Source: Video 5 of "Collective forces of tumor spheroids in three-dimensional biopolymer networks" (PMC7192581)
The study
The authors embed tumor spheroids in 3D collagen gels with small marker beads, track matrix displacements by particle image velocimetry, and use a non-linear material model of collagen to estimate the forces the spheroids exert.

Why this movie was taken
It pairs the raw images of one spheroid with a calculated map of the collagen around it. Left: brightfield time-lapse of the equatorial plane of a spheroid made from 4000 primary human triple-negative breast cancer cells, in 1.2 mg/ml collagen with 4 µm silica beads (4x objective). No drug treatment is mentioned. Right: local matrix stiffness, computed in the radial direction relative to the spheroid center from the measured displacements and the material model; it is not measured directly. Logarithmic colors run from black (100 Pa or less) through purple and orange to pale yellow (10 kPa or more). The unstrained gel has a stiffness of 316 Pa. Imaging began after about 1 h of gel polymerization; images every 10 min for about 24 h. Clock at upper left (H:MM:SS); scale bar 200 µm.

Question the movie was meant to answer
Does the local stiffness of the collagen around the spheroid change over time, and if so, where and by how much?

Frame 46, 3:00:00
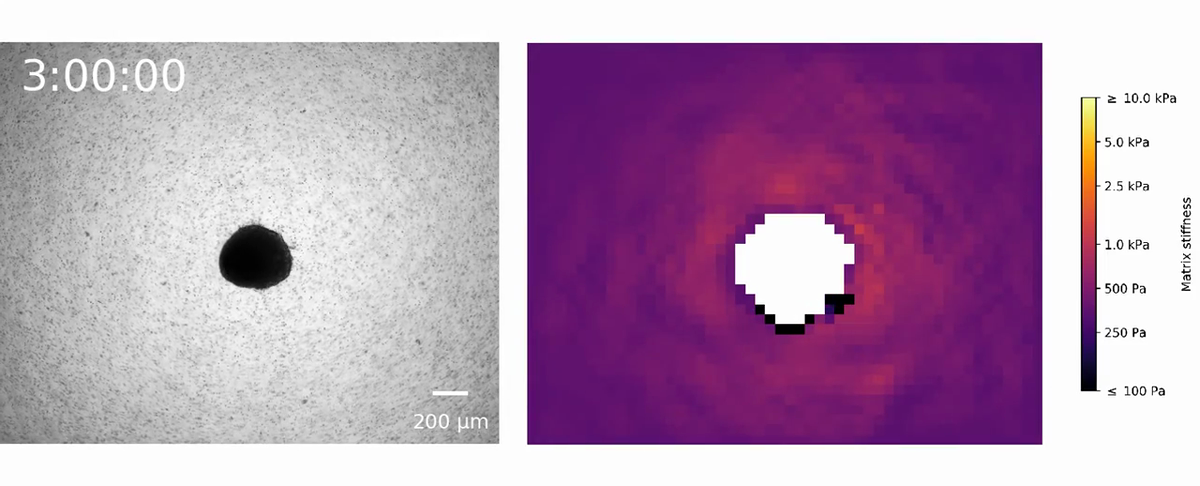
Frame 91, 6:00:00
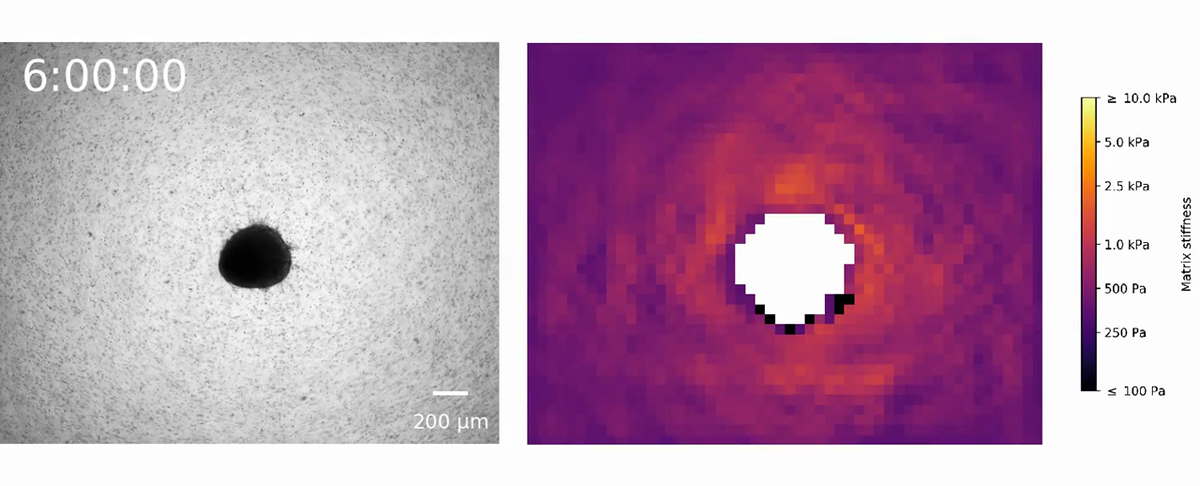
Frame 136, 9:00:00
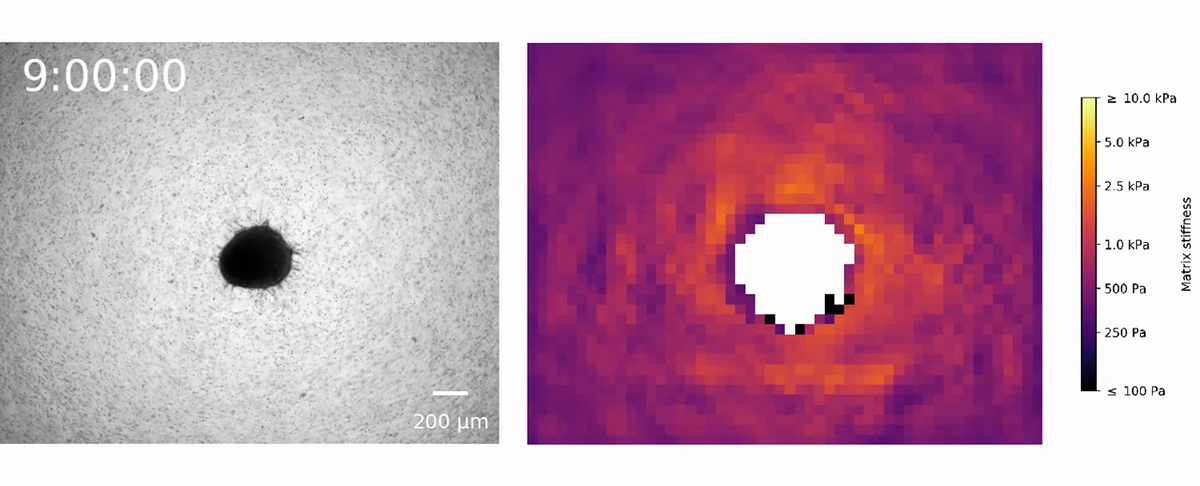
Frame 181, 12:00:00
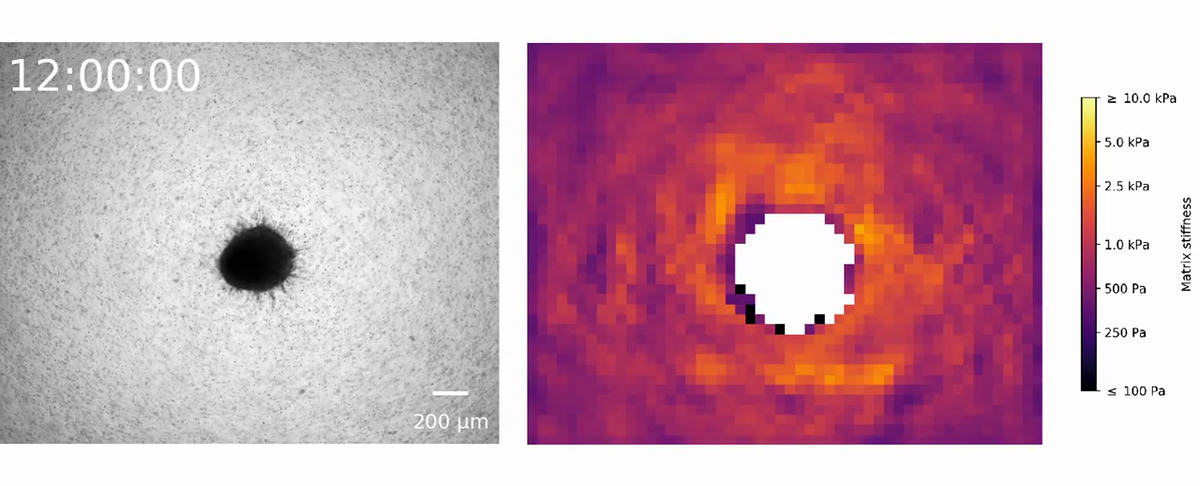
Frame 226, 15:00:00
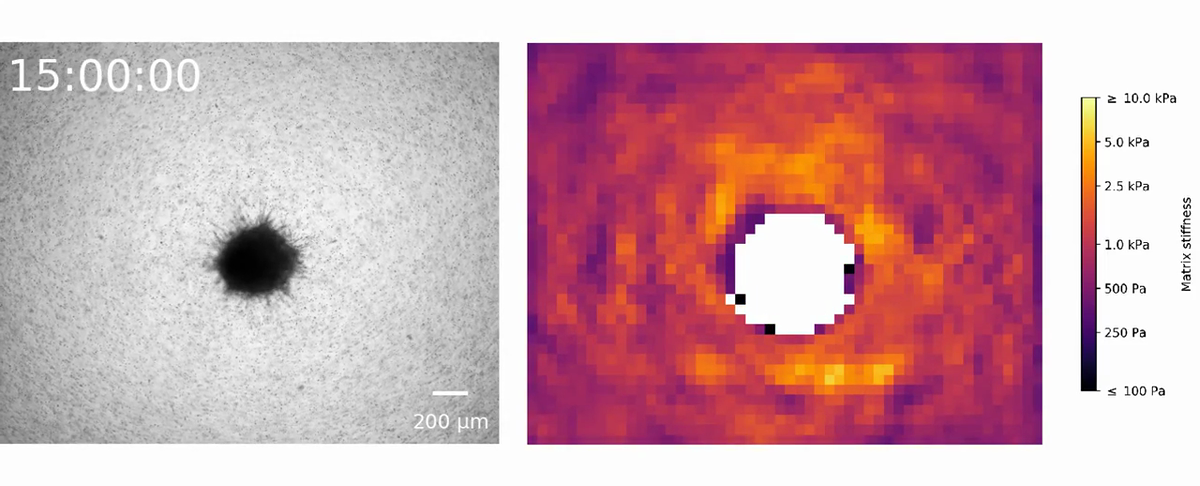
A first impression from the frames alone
The 'stiffest' collagen may be a weak, over-stretched seam: the distant patch is a band running across the pull. Seen: the stiffest patch is a narrow, fairly straight band, several hundred micrometers long, lying mostly across the radial direction. It has an abrupt end and is faintly visible by 2:00-3:00. By 15:00 it exceeds the gel between it and the spheroid (about 6 versus 1-2 kPa). Established: radial pull from one ball in a uniform gel should weaken with distance, and fibers that channel force should form streaks pointing at the ball. Inference: a band across the pull fits a step in displacement better than a fiber cable. The map derives stiffness from strain with one material law for the whole gel, so a sparse or tearing layer would stretch more and be scored as stiff although it is mechanically weak. This weakens the fiber-tract explanation in my notes. A local tracking bias could also produce the step.

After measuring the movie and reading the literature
The stiffest collagen spot is inferred, not measured
In one movie, the stripe of gel marked as stiffest is where the gel was calculated to stretch most, and re-tracking its beads found only a small extra stretch there, so the map cannot say whether that gel is stiff, weak or partly mismeasured.

Direct stiffness, fiber density and the authors' raw displacements were not available, so the cause of the stripe is untested. Everything here concerns one spheroid.

A contracting spheroid should stretch collagen most near its surface. In Video 5 the highest calculated stiffness instead lies in a straight stripe about 650 µm from the center: faint at 2-3 h, 6 kPa at its peak by 15 h against 1.4 kPa just inside, and 7.4 kPa at the end. This is probably the paper's quoted 7585 Pa maximum, although the text places the strong stiffening "close to the surface".

The map takes radial strain and passes it through one law for the whole gel. More stretch is always scored as stiffer, so the map alone cannot separate a stiff tract from a weak seam. That part of the reader's argument stands.

I re-tracked bead patches in Video 4, the same spheroid. With strain placed at starting positions, 3 of 3 window sizes show a small excess at 16 h: about 0.095 against 0.08, 1.2-1.5 SD above 31 overlapping comparison boxes, against 3.5 SD in the map. About 60% of the map's excess is not reproduced. Several results go against a real excess: none is seen at 2-6 h (0 of 3 windows above 0.6 SD); the stripe is the highest box in 0 of 3 windows at 16 h and 1 of 3 at 20 h; and in the other 2 of 3 coordinate schemes the same box shows almost no excess. My source was compressed video, so the authors' raw result may be better than mine.

The ring-wide strain pattern drifts inward by about one cell, as gel does, which argues against an optical stain. The stripe alone moves less clearly.

Is it a weak seam? Lying across the pull is weak evidence: other patches do so, and simulated error passed through the radial difference looks similar, though the map's patches are somewhat longer than simulated and a 13-cell band was not tested. Video 7 patches are also elongated sideways. Beads are sparser in the footprint at 1 h (92 against 111 +/- 10) and normal by 12 h; this was found after the fact and equally suggests poor tracking. Stress balance computed from the map fails at the stripe, but it uses the strain I could not fully reproduce. No tear is visible.

I favor a small strain excess enlarged by measurement and by the law (about 0.5); measurement error as main cause is about 0.3 and a weak layer about 0.22-0.25. The nearest paper I opened is the source itself; unevenness in collagen is known from an abstract only (PMC4348423).

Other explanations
1. Sparse, weak, over-stretched layer (the reader's), about 0.25. For: in the strain footprint, bead density is 92 against 111 +/- 10 per 10,000 px at 1 h and 96 against 113 +/- 12 at 6 h; texture 6.88 against 7.40 +/- 0.22 and 7.21 against 7.86 +/- 0.16. Against: found after the fact; density is normal at 12 h (111 against 110); the box was fixed in the image; beads are not fibers; focus or lighting could lower texture; sparse beads also worsen tracking; no tear seen; excess small and scheme-dependent.
2. Displacement-measurement error as the main cause, about 0.3. For: the band falls from 3.5-4 SD to 0.5-1.5 SD on re-tracking; almost no excess in 2 of 3 schemes; absent at 2-6 h although the map is 3.4 SD at 6 h. Against: positive in all 3 windows from 12 h.
3. Truly stiffer fiber tract, about 0.05. Such an inclusion in series should stretch less (inference); not tested.
4. Fixed optical defect, below 0.05: no static feature, pattern drifts inward. Against this exclusion: the band itself stays in rows 33-34, moving at most about a cell, less than local gel motion.
5. Beads at other depths, not testable in one plane.
Orientation: patches elsewhere in the map are also long across the pull (two-cell correlation 0.58 against 0.18), and simulated isotropic error after the radial difference gives 0.30 against -0.17 or 0.55 against 0.17. So orientation is weak evidence for a seam. Against: the map's sideways correlation at 3-4 cells (0.37, 0.21) exceeds the null (at most 0.28, 0.10), error size was not matched to data, and how often error makes a 13-cell band was not tested.

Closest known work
Nearest paper opened: PMC7192581 (the source). Same map, same method and the 7585 Pa maximum; what is left is where that maximum lies and how weakly it is reproduced by re-tracking.
Not opened, openings of abstracts only: PMC4348423, local stresses up to an order of magnitude above average in sheared collagen, over lengths well above the mesh; same kind of unevenness, but no spheroid and no inferred stiffness map. PMC8076128, magnetic probes show local softening and stiffening by fibroblasts; direct probing instead of inference. PMC7224212, stiffness recovered from large displacements by an inverse problem, in cartilage and biomaterials.
Four searches returned no report of this band; that is a limited search.

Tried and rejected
Static optical pattern: none at the band in the time average. First-frame dark patch near the band's right end: unlikely as main cause, because the band gains strain in every epoch to 15 h. Flipped map: correlation near zero or negative. Frame-by-frame summation on the compressed video: map correlation 0.09 (corner overlays included), 0.43 after smoothing; too noisy to judge. The first 21 px ring test had 8 comparison boxes on a partial field and gave a larger excess (2.4 SD at 16 h); replaced by the full field with 31 boxes. Two scripts failed. Not tested: sub-pixel locking of the PIV, a band box moved with the gel, stress balance using re-tracked strain.

